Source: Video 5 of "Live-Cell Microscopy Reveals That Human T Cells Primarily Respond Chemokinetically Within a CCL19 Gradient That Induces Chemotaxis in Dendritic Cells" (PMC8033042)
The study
The authors use an under-agar assay with live-cell microscopy to film how human monocyte-derived dendritic cells (mDCs) and human T cells move in response to the chemokine CCL19, given as a gradient or at a uniform concentration.

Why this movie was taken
It is the uniform-concentration condition for T cells filmed without mDCs. CCL19 (100 ng/mL) was mixed into the 0.5% agar before it set. Polyclonally expanded human blood T cells, stained with a Cytotrack dye (shown in red), were put in a well cut in the agar, from which they can move under the gel. Single panel, 10x objective; images were taken every minute, for up to 6 h. Printed labels run from 0 H to 6 H; the movie has 300 frames, so the exact time per frame is unsure. Scale bar 100 µm. Identification follows file order and the supplement title; the legend text under that title says mDCs, probably a copying error, so the cell type is not fully certain.

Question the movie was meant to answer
How do T cells move, if at all, when CCL19 is the same everywhere?

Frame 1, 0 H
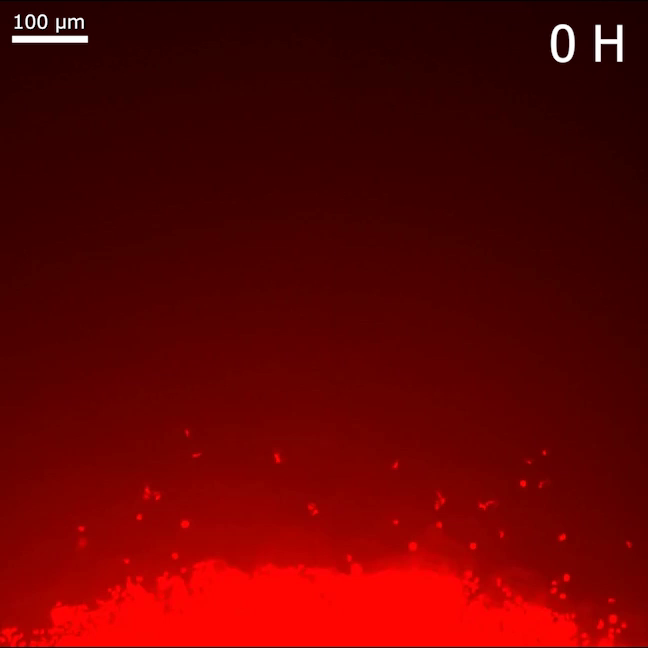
These T cells sit packed in a well cut into the agar, and to leave it they must squeeze into the thin space between gel and dish. Expanded blood T cells can carry CCR7, the receptor for CCL19. From other work, CCR7 signals through Gi proteins to drive actin polymerisation at the front, while myosin II contracts the rear, letting a confined T cell crawl with little adhesion. A gradient can bias where that front forms; an even concentration can stimulate motility (chemokinesis) but gives no direction. CCL19 also makes CCR7 internalise, so cells that bind and remove it could, in principle, carve their own local gradient. The movie tests whether T cells under uniform CCL19 stay put, wander or spread outward.

At 0 H nearly all the dye-labelled cells still form a dense mass in the well, whose out-of-focus light makes the surrounding haze, which does not map CCL19. A few dozen cells already lie under the agar, the farthest nearly 200 µm from the edge. Some are round and probably resting; others are elongated or irregular, which suggests polarised crawling, although a few may be touching neighbours. One frame cannot show whether they crawled there or were pushed in during loading.

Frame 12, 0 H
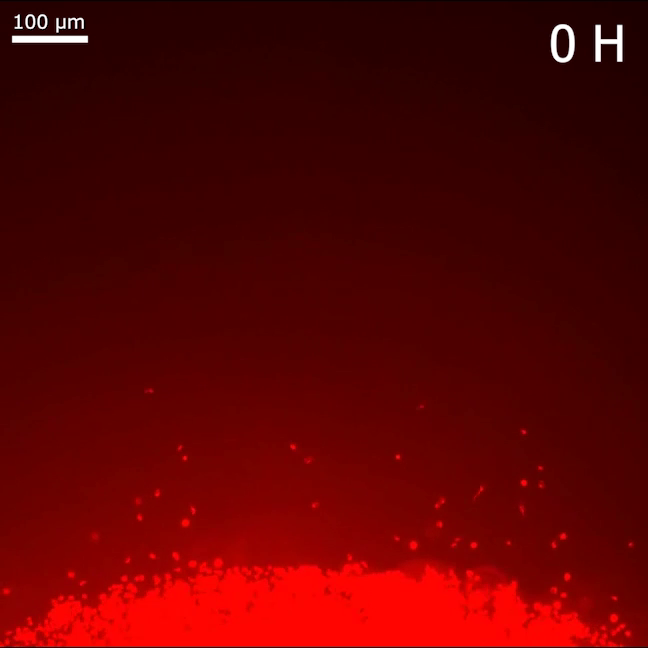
Some of these T cells are now clearly crawling while others stay parked. One faint cell passes a stationary neighbour and keeps heading outward for roughly 100 µm, on the order of 10–15 µm per minute if frames are about a minute apart, a typical speed for amoeboid T cells. Such a sustained path fits a stable actin-rich front and contractile rear, and drift is unlikely because round cells beside it hold their positions. Those cells may be unpolarised, poorly responsive or damaged.

Another cell appears to go outward, then turn back, and an elongated cell near the well changes shape with little net movement, so polarity does not guarantee travel. The farthest cells now lie about 250 µm from the rim, but the dense front has barely advanced. A few outward tracks could be random dispersal from a crowded source under even CCL19; self-made gradients cannot be judged yet.

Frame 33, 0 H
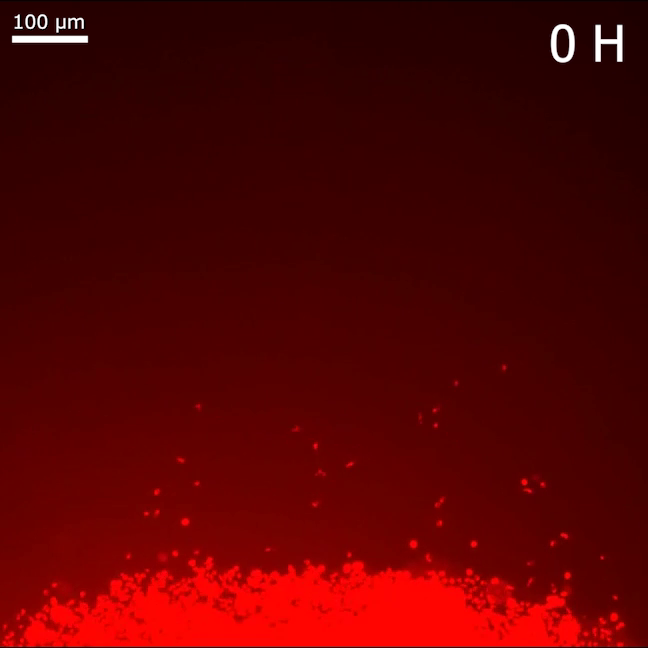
These T cells are now spreading more like explorers than a directed group: the motile ones keep crawling but change heading, and the population gains little ground. One of the farthest cells appears to reach almost 300 µm from the rim, then drop back toward the well, at roughly 10–15 µm per frame, though identity between sampled frames is not certain. Others shift sideways. This is what uniform CCL19 would predict if CCR7 signalling sustains motility while the actin-rich front reorients spontaneously, but without a CCL19-free control the chemokine's contribution is unproven.

An elongated cell outside the rim stretches further, then seems to leave its spot, so a polarised cell can stall before travelling. By contrast, several round cells and a close pair hold their positions throughout, so non-movers persist and bulk flow is unlikely. The dense front still barely advances, and the number of cells outside has not clearly grown. Sustained outward bias, expected of a self-made gradient, is not evident so far.

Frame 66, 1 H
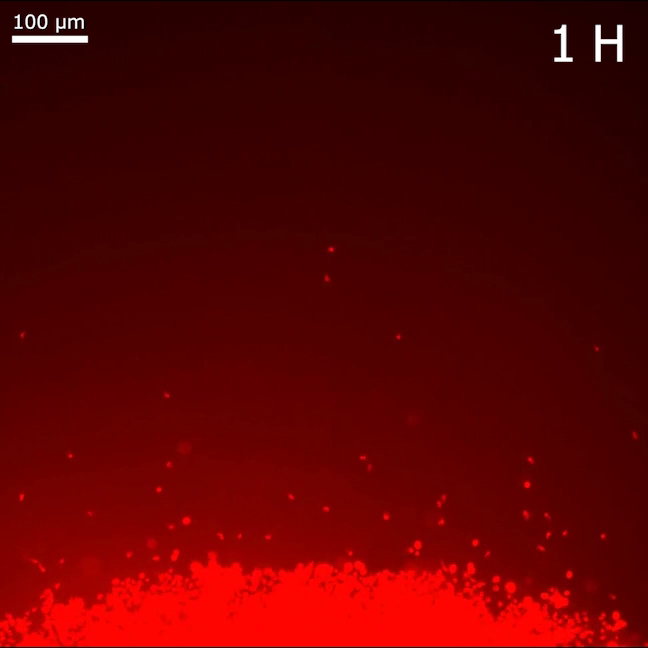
The motile T cells now reach farther under the gel: the leading pair lies about 400 µm from the rim, versus nearly 300 µm before, and others have appeared toward both sides of the field. The dense front still barely advances, so the ground is gained by individual cells. The lead changes hands on the way. The cell that leads midway, nearly 300 µm out, probably turns back and ends little more than 100 µm from the rim, while two others keep crawling outward and replace it. Each probably holds a stable actin-rich front for several frames at a time and then re-aims it.

A few far-travelling cells do not require a directional cue. Random walkers leaving a crowded edge spread into empty space, and those that happen to keep their heading get farthest. A former leader falling back by more than 150 µm, and cells fanning out without advancing as a wave, fit dispersal better than a strong self-made CCL19 gradient, but a weak one remains possible. Several round cells and the close pair hardly move, so flow is unlikely and motility remains uneven between cells.

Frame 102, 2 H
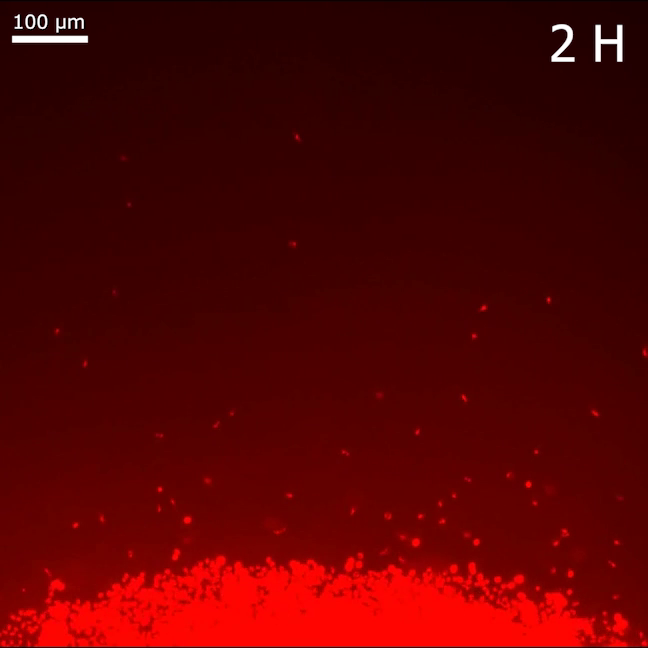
More T cells are now exploring deep under the gel. The number lying more than about 200 µm beyond the dense front has roughly doubled, from about seven to fourteen, and the farthest are now about 550 µm out, against about 400 µm before. Because the front itself barely moves, this growth comes from individual cells crawling away.

The advance is not steady. Both former leaders first slip back by about 100 µm. One of them probably keeps going, ending only about 220 µm out, while the other probably turns outward again, regains about 415 µm and stops there. A new leader, starting nearer the well, covers over 200 µm in the last dozen frames, close to 20 µm per frame. Another cell enters from the side of the field more than 500 µm out, then stops and holds its place. Such run-and-pause behaviour, with one leader giving back nearly half its distance, probably reflects cells repeatedly building and losing an actin-rich front. It fits dispersal from a crowded source into empty space, though a weak self-made CCL19 gradient could still add outward bias. Several round cells and the close pair stay put, so these cells remain non-motile and flow is not carrying the others.

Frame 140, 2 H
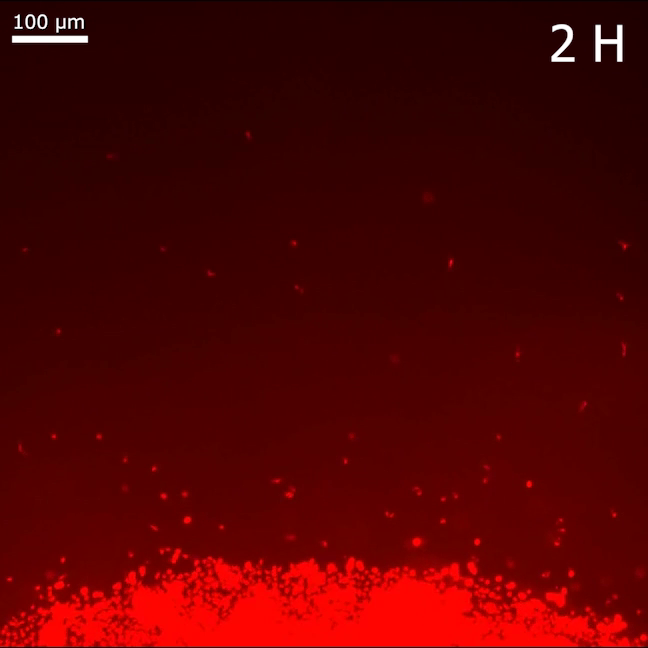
The motile T cells now reach the limit of the imaged gel, but their farthest members do not hold their ground. At least three cells get to roughly 690 µm or more from the rim partway through the interval, and at least two of them come to the far edge and are then gone from view, so the count of far cells is a minimum. Another cell, starting less than 200 µm out, runs and re-aims to about 630 µm in some thirty frames, then turns back to about 560 µm at roughly 15 µm per frame. That one reversal sets the outermost position at the end, close to where the interval began.

Behind them, cells more than 400 µm out rise from about four to eight, including some far to either side. Turning back in open space argues against a strong, lasting self-made CCL19 gradient and fits fronts that reorient spontaneously. One T cell about 415 µm out stays parked throughout, so even a cell that crawled there can stop for a long time. The packed mass looks more gapped, perhaps from rearrangement or departures, but its edge has not advanced.

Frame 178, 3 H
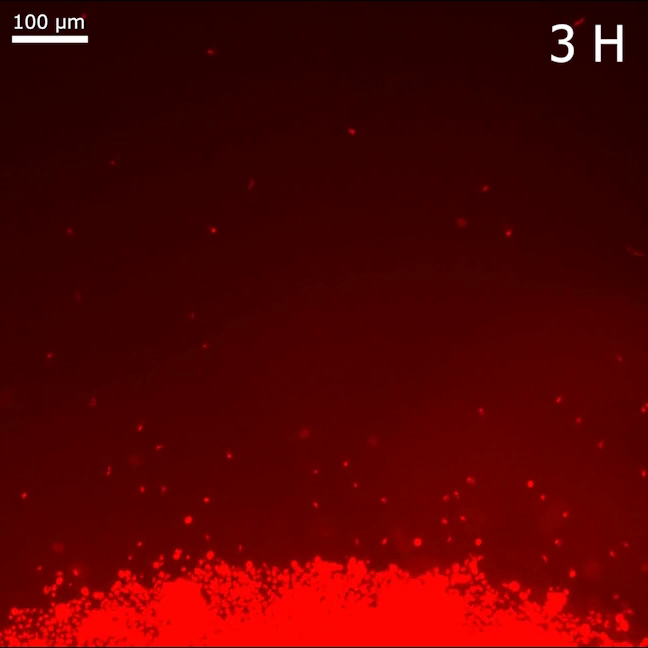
The motile T cells keep spreading into the empty gel space: cells more than about 400 µm beyond the front rise from about eight to ten, while the packed front stays where it was. Several cells, not one, now make the full crossing. At least four come within about 170 µm of the far edge of the field, and two or more reach it and leave, so the farthest cell in view is repeatedly a different one. One of them first slides sideways for well over 100 µm, then runs out to the edge at roughly 20 µm per frame. That suggests an actin-rich front that can steer without collapsing.

At that pace a straight run would cover the field in less than an hour, yet after three only a minority of cells are so far out. Pausing, turning and late departure probably account for this. One T cell about 430 µm out parks for the second half of the interval, and several round cells near the well still hold their places. Random dispersal under even CCL19 remains sufficient, although long outward runs neither prove nor exclude a weak self-made gradient.

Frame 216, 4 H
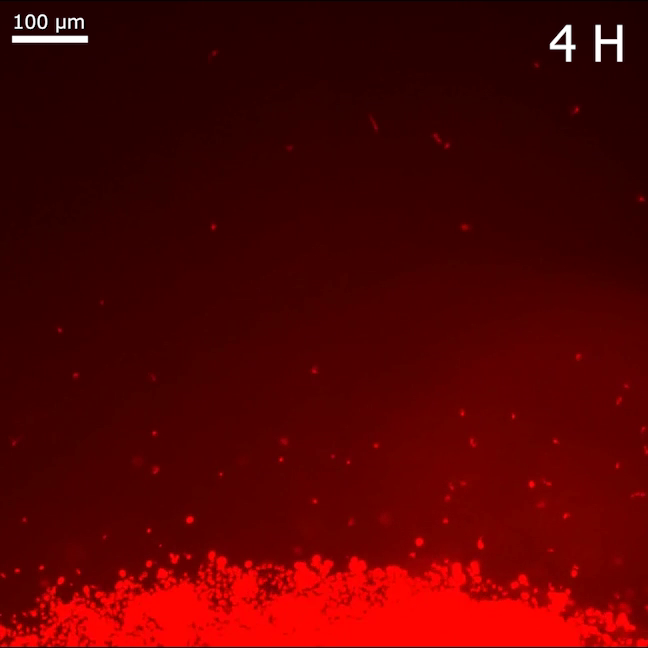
The motile T cells are now redistributing more than accumulating: about ten still lie over 400 µm beyond the front, but those past roughly 550 µm rise from about two to five. This fits random dispersal nearing a balance, with crawlers replacing cells that turn back or leave the imaged area. Far positions are not kept, since cells near the far edge come and go within a few frames.

Early on, about ten cells briefly line up in a loose file reaching from the rim to nearly 200 µm out, several of them stretched as they pass. The file has broken up a few frames later: some of its members go outward, at least one heads back to the well, and a knot of about five near its tip disperses. Cells sharing a path, touching, or a local easy route under the gel could each produce this; a CCL19 trail would be expected to hold cells to one direction for longer, which they do not do. A thin, stretched cell deep under the gel suggests strong polarisation.

One cell about 440 µm out stays nearly fixed. The formerly parked cell at similar depth shifts by about 30 µm and then returns. Bright round cells near the well and the dense front still do not advance.

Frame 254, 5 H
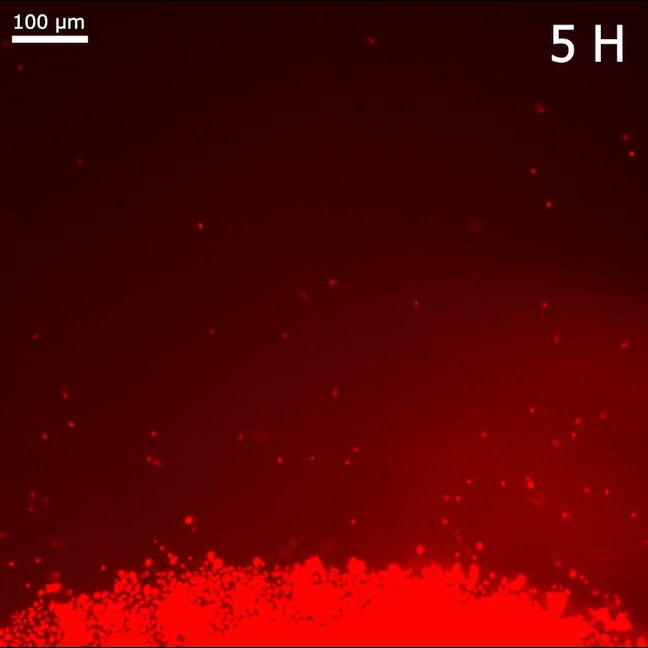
The T cells continue to exchange places across the gel without the far group growing much. About ten or eleven cells again lie over 400 µm beyond the front, and those past about 550 µm fluctuate around four or five. A few come within about 50 µm of the far edge of the field and are gone soon afterward, so losses from view probably offset arrivals. Cells between 200 and 400 µm rise modestly, from about twelve to sixteen, showing continued supply. This still fits random dispersal under even CCL19, with no sign of a coherent outward wave.

Stopping is also reversible for some cells. One resting site about 440 µm out empties mid-interval, then is occupied again nearly 20 µm away, either by the same cell after an excursion or by a replacement. The other long-parked cell at that depth shifts by about 20 µm, then blurs, perhaps by moving out of focus or spreading. Bright round cells near the well stay put, and the dense front still does not advance.

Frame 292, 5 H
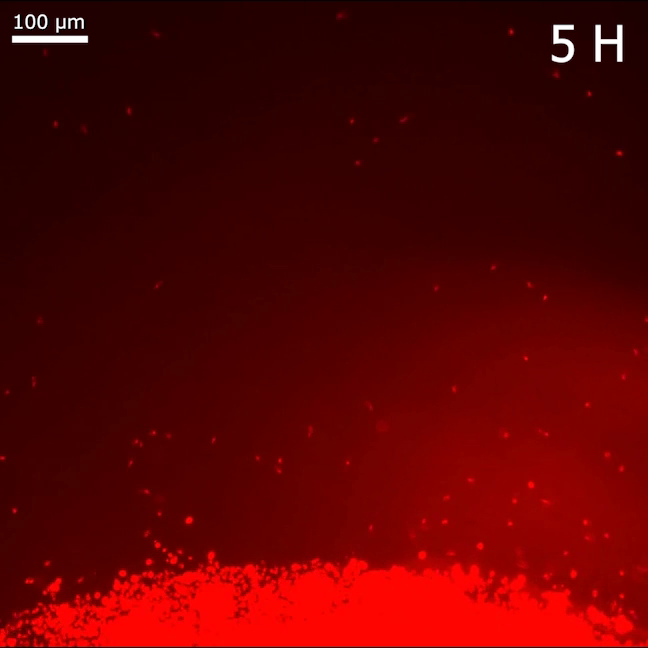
The motile T cells now push more of their number into the deepest part of the gel. Cells beyond roughly 550 µm from the front rise from about six to thirteen, mostly in the last dozen frames, while those between 400 and 550 µm fall from about five to one. The plateau of the previous hours was therefore not the end of the spreading, although numbers this small fluctuate.

Four cells end within about 80 µm of each other deep in the gel, but they come from opposite directions. Three crawl outward from the middle of the gel, while the fourth comes back toward the well from the far edge of the field, dropping from about 730 to 580 µm. Meeting from both sides is what independent crawlers do by chance; a shared outward cue, such as a self-made CCL19 gradient, would not bring the fourth cell back. Elsewhere another cell that has gone past 700 µm also turns inward.

Long rests also end: both parking sites about 440 µm out are now empty, so those cells probably rebuilt polarity and left. Bright round cells near the well remain fixed, and the packed front still has not advanced, so flow is unlikely.

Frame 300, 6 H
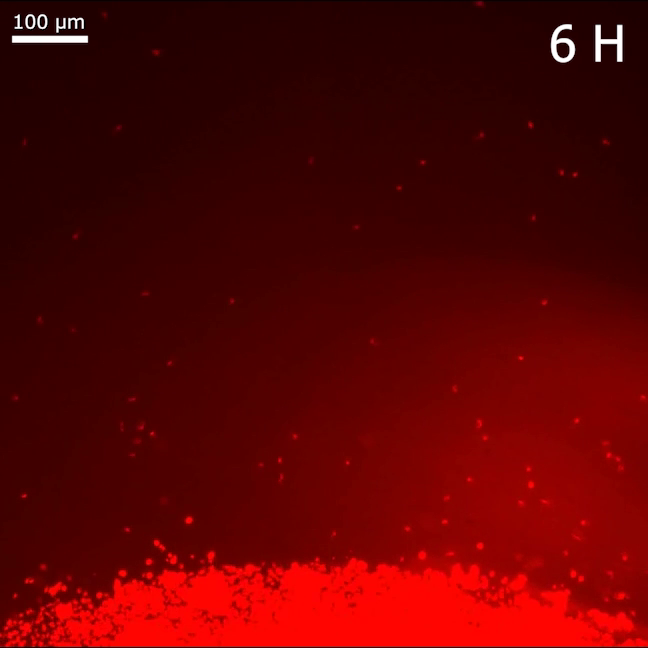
The T cells end the film still motile and still steering independently. The recent outward surge does not last: cells past about 550 µm fall from about thirteen to eight, while those between 400 and 550 µm rise from one or two to about eight. So the deep push was largely a passing fluctuation. The central group of four scatters, with one cell dropping back by about 85 µm, so that bunching was probably chance rather than a shared self-made CCL19 cue.

Fast, straight runs now go both ways. One cell about 150 µm out runs almost straight outward for roughly 185 µm in eight frames, while another, about 600 µm out, runs inward for about 150 µm over the same frames. Both keep above 20 µm per frame, so a persistent front does not have to point away from the well. Such speed fits a T cell; in the same group's films of mDCs alone, moving cells typically cover only 5–7 µm per frame. Nearby cells shuffle locally, while bright round cells and the packed front stay put.

Under even CCL19, these T cells mainly disperse from a crowded source without a coherent advance. Whether CCL19 drives their motility needs a chemokine-free control.

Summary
These T cells leave a crowded well and crawl individually beneath agar containing uniform CCL19. From other work, Gi-coupled chemokine receptors promote actin assembly at the front while myosin II contracts the rear, for directed and undirected crawling alike (PMC4865483); this unlabelled machinery probably supports the movement seen here. At 0 H, the few dozen cells outside the packed mass lie within about 200 µm of it. At 1 H, leaders reach about 400 µm, and about seven cells lie beyond 200 µm. Early in 2 H there are about fifteen, reaching 550 µm, and later in that hour the first cells come to the far edge of the field, over 700 µm out, and leave it. The 3–4 H intervals bring repeated crossings along with pauses, sideways turns and returns, and the number in view beyond 400 µm levels off near ten before rising again late in 5 H. By 5–6 H, about 30 cells lie beyond 200 µm, scattered across the gel, and a late bunching of cells arriving from both directions dissolves. The edge of the packed mass barely advances. Dispersal therefore comes from a motile minority, with departures and turns continuing to the end, rather than from a moving wave.

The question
Under uniform CCL19, some T cells move actively, covering about 15 µm per frame while moving (roughly 13 µm per minute, since each printed hour spans about 50 frames), but with unsteady headings, while most remain in or near the well. They are about half as wide as the mDCs in the same group's mDC films and more than twice as fast, which supports their being T cells. They spread without a coherent front, and leaders repeatedly turn back. Outward steps outnumber inward ones by about 1.9 to 1; simple unbiased walkers leaving an edge would give about 1.5, and T cells in the gradient movie show about 2.4. Headings also hold slightly better outward than inward, a difference clearly larger in the gradient movie. So individual, mostly undirected dispersal fits best, with a possible weak outward bias. Such a bias could come from cells removing CCL19 near the well, or from CCL19 leaking into the well fluid; neither is visible here. The movie cannot show that CCL19 causes the motility, because the set has no chemokine-free T cell film, and activated T cells elsewhere wandered at similar speed in a weak CCL19 gradient that did not guide them (PMC3064588).

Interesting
1. Several bright, round cells near the rim remain nearly fixed from 0 to 6 H while others crawl past. They could be dying, trapped or low in CCR7. Their immobility is clear; the cause is not. Viability dye, CCR7 staining and matching dye-only controls could separate these.

2. Some cells rest for long periods deep under the gel, about 415–440 µm out, one of them for about 50 frames or an hour, and these sites later empty. This could reflect reversible loss of polarity, receptor desensitisation or local confinement; from other work, CCL19 strongly desensitises and internalises CCR7 (PMC3064588). I am confident of the pauses, less so of the cause. Minute-by-minute tracking with an actin reporter and CCR7 imaging would test it.

3. In 3 H, about ten cells briefly line up in a file from the rim, and around 6 H about half a dozen lie close together roughly 200 µm out. T cell contacts, gel irregularities or chance could explain this. The grouping is visible; attraction is speculative. Compare clustering with simulated independent walkers, then vary cell density and block adhesion molecules such as LFA-1.

